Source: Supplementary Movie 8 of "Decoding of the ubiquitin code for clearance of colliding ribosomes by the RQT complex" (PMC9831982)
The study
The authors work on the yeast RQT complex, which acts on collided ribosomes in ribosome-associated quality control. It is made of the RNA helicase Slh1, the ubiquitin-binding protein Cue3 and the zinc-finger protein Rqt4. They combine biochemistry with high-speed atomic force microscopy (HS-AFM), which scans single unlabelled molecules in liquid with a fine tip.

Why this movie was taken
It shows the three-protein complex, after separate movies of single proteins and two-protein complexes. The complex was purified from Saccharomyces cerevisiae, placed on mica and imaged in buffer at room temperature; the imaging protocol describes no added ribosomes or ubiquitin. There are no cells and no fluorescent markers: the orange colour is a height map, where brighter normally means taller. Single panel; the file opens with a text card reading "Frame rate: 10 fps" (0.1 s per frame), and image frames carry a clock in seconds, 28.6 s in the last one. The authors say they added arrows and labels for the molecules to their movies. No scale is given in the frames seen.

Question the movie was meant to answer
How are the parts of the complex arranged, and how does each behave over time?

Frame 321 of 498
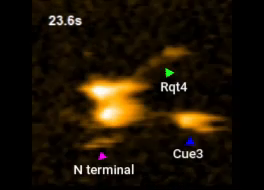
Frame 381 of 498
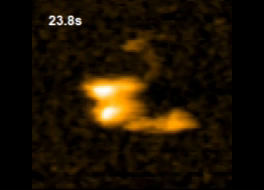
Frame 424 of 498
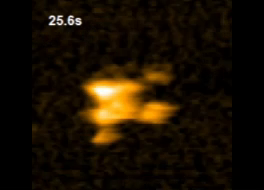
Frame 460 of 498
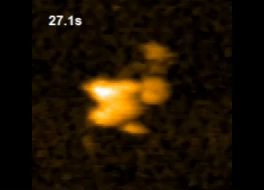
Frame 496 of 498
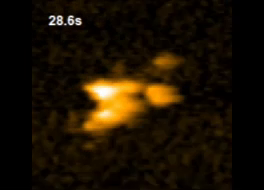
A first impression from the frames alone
The lower Slh1 peak drops for about 2.7 s while height appears further inward, then recovers. Seen: at 25.6-28.0 s the peak nearest the arm is dimmer, and a local maximum appears toward the centre of the core. At 26.3 s the inner spot looks brighter than the old peak, roughly 6-7 nm away (my estimate), and at 28.0 s the centre is again prominent. By 28.6 s the corner peak is back. The far peak stays in place. Inference: moving height from corner to centre fits one cassette rotating or tilting better than general height loss or drift, and no added ATP is mentioned in the background. A blunted tip would be expected to alter neighbouring features too. The far peak is saturated, so small changes there are hidden.

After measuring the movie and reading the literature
One helicase lobe briefly looks slightly lower
In one unlabelled yeast RQT complex, the helicase lobe nearest the flexible arm once looked about 0.3-0.4 nm lower for roughly 2.6 s and then mostly recovered, but no matching height appeared further inward, and dips of similar relative size occur in three of four other two-lobed movies from the paper.

First, what is missing: the test the rotation claim needs, raw heights with trace and retrace fitted by simulated Slh1 images, cannot be run on colour video. The claim rests on one episode in one molecule, and its key prediction, height moving inward, came out against it.

Slh1 is a tandem helicase seen here as two lobes. I collapsed repeated video frames into unique scans and used the green channel as a height index, because red and blue clip; the nanometre scale, from the colour bar of Fig. 3l, is approximate.

The drop holds. The lower peak averaged 5.23 nm early, 5.30 just before, 4.90 during 25.6-28.0 s and 5.24 in the last five scans; no early 25-scan stretch had a mean below 5.12. A dip measure requiring recovery on both sides gives 7.6%, or 8.3% when the peak may move within its window. The far lobe's unclipped shoulder did not fall and background stayed flat.

The inward gain fails. The inner spot stayed at 4.62-4.68 nm. It is already a separate bump in 34 of 86 early scans and is easier to see, in 26 of 30 scans, when the taller peak dims. Within the episode it matched or beat the old peak only at frames 420 and 440. Peak and inner heights are not anticorrelated.

Other movies: the same measure finds a recovering dip in one of two lobes in Slh1deltaN (7.0%), Slh1/Rqt4 (7.1%) and Slh1 alone (14.9%, streak-prone), but in neither lobe of Slh1/Cue3 (at most 2.6%). A comparable dip therefore does not need the arm or Cue3, though I cannot match the lobes to the same cassette.

Against my reading: the first 8 s of this molecule and the Slh1/Cue3 movie lack such dips; Slh1 and Slh1deltaN also drift down; lobe-box height did not recover fully; late height changes go with lateral lobe position (r=-0.58) and slowly with Cue3 position and arm height (r=0.47 each), although the latter two vanish scan to scan and early on.

Best reading (inference, about 55%): slow wobble, tilt or tip compression of a loosely held lobe. Cryo-EM reports few contacts between the cassettes; homologue BRR2 shows different cassette orientations; HS-AFM has shown domain height states in Cas9.

The source paper calls Slh1's overall structure stable, prints one still from the dim period without comment, and plots no lobe-height time course in Fig. 4 or Supplementary Figs 3-6. It is unreported but small and of a familiar kind.

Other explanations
(1) One cassette rotates or tilts and carries height from corner to centre (first reader). About 10% as stated. For: frames 420 and 440 have the maximum inward; in the late segment height changes go with lateral position (r=-0.58 scan to scan); relative x moved from 4.8 to 1.8 px. Against: inner height flat over 25 scans, no anticorrelation, lateral shift began before the drop (3.2 px by 24.7-25.4 s). The decisive test, model fitting to raw images, was not run.

(2) Cue3 or the N-terminal arm lies on or under the lobe, adding height, and leaves. About 17%. For: late segment, lower peak against Cue3 vertical position r=0.47 and arm height r=0.47; an earlier version gave 0.58 for Cue3. Against: scan-to-scan -0.10 and 0.16; early segment -0.14 and 0.25; the peak recovers with Cue3 still high (y about 93 px); comparable dips without Cue3 or arm. An earlier, broader arm measure gave -0.48, so the arm result depends on the box.

(3) Tip, feedback or line-levelling artefact. About 16%. For: only colour video exists; fast-axis streaks; slow drift in two other movies. Against: background beside the lobe flat; far shoulder did not fall; levelling predicts the opposite, since the lobe was brightest when Cue3 shared its scan lines (same-row height 3.80-4.36). Global brightness change or tip blunting is disfavoured for the same reasons.

(4) Pure noise. About 2%: outside all early 25-scan windows.

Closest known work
Nearest opened paper: PMC9938168, cryo-EM of ribosome-bound RQT; Slh1 bi-lobed, few contacts between cassettes, RQT repositioned between C1 and C2. Same protein; ribosome-bound, static, no free-complex lobe height. Left as new: one about 0.35 nm, seconds-long dip of one lobe in a single free complex.

PMC10071561 (opened): BRR2 cassettes take different relative orientations in different crystals. Same kind of flexibility; different protein, no time course.

PMC5681550 (opened): HS-AFM of Cas9; apo form flexible, HNH domain height states differing by 0.8+/-0.2 nm (n=14). Same kind of measurement; there repeated states, here one graded episode.

PMC12785683 (abstract only): HS-AFM of apo P-glycoprotein, spontaneous domain opening without ATP; different protein.

PMC10076317 (opened): ASCC3-TRIP4 structure; passages read contained no cassette-motion result.

No HS-AFM report of Slh1 lobe-height dynamics was found in the searches made.

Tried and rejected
General brightness or fade: fade frames excluded. Drift: registration shifts sd 0.1 px vertical, 0.6 px horizontal. Line levelling: wrong sign. Peak sliding out of a fixed patch: a wider moving maximum gives the same dip (8.3%). Cue3 or arm as driver: slow correlation only. Height conservation: inner flat, no anticorrelation. My earlier claim that similar wander exists elsewhere rested on window minima, which drift could give; the recovering-dip measure replaces it and keeps it for one lobe each, while the second Slh1deltaN lobe shows none (-0.2%). Correlations in a check for the early segment included fade frames and are not used. One difference-map panel (frames 420, 440) was empty through an indexing error.

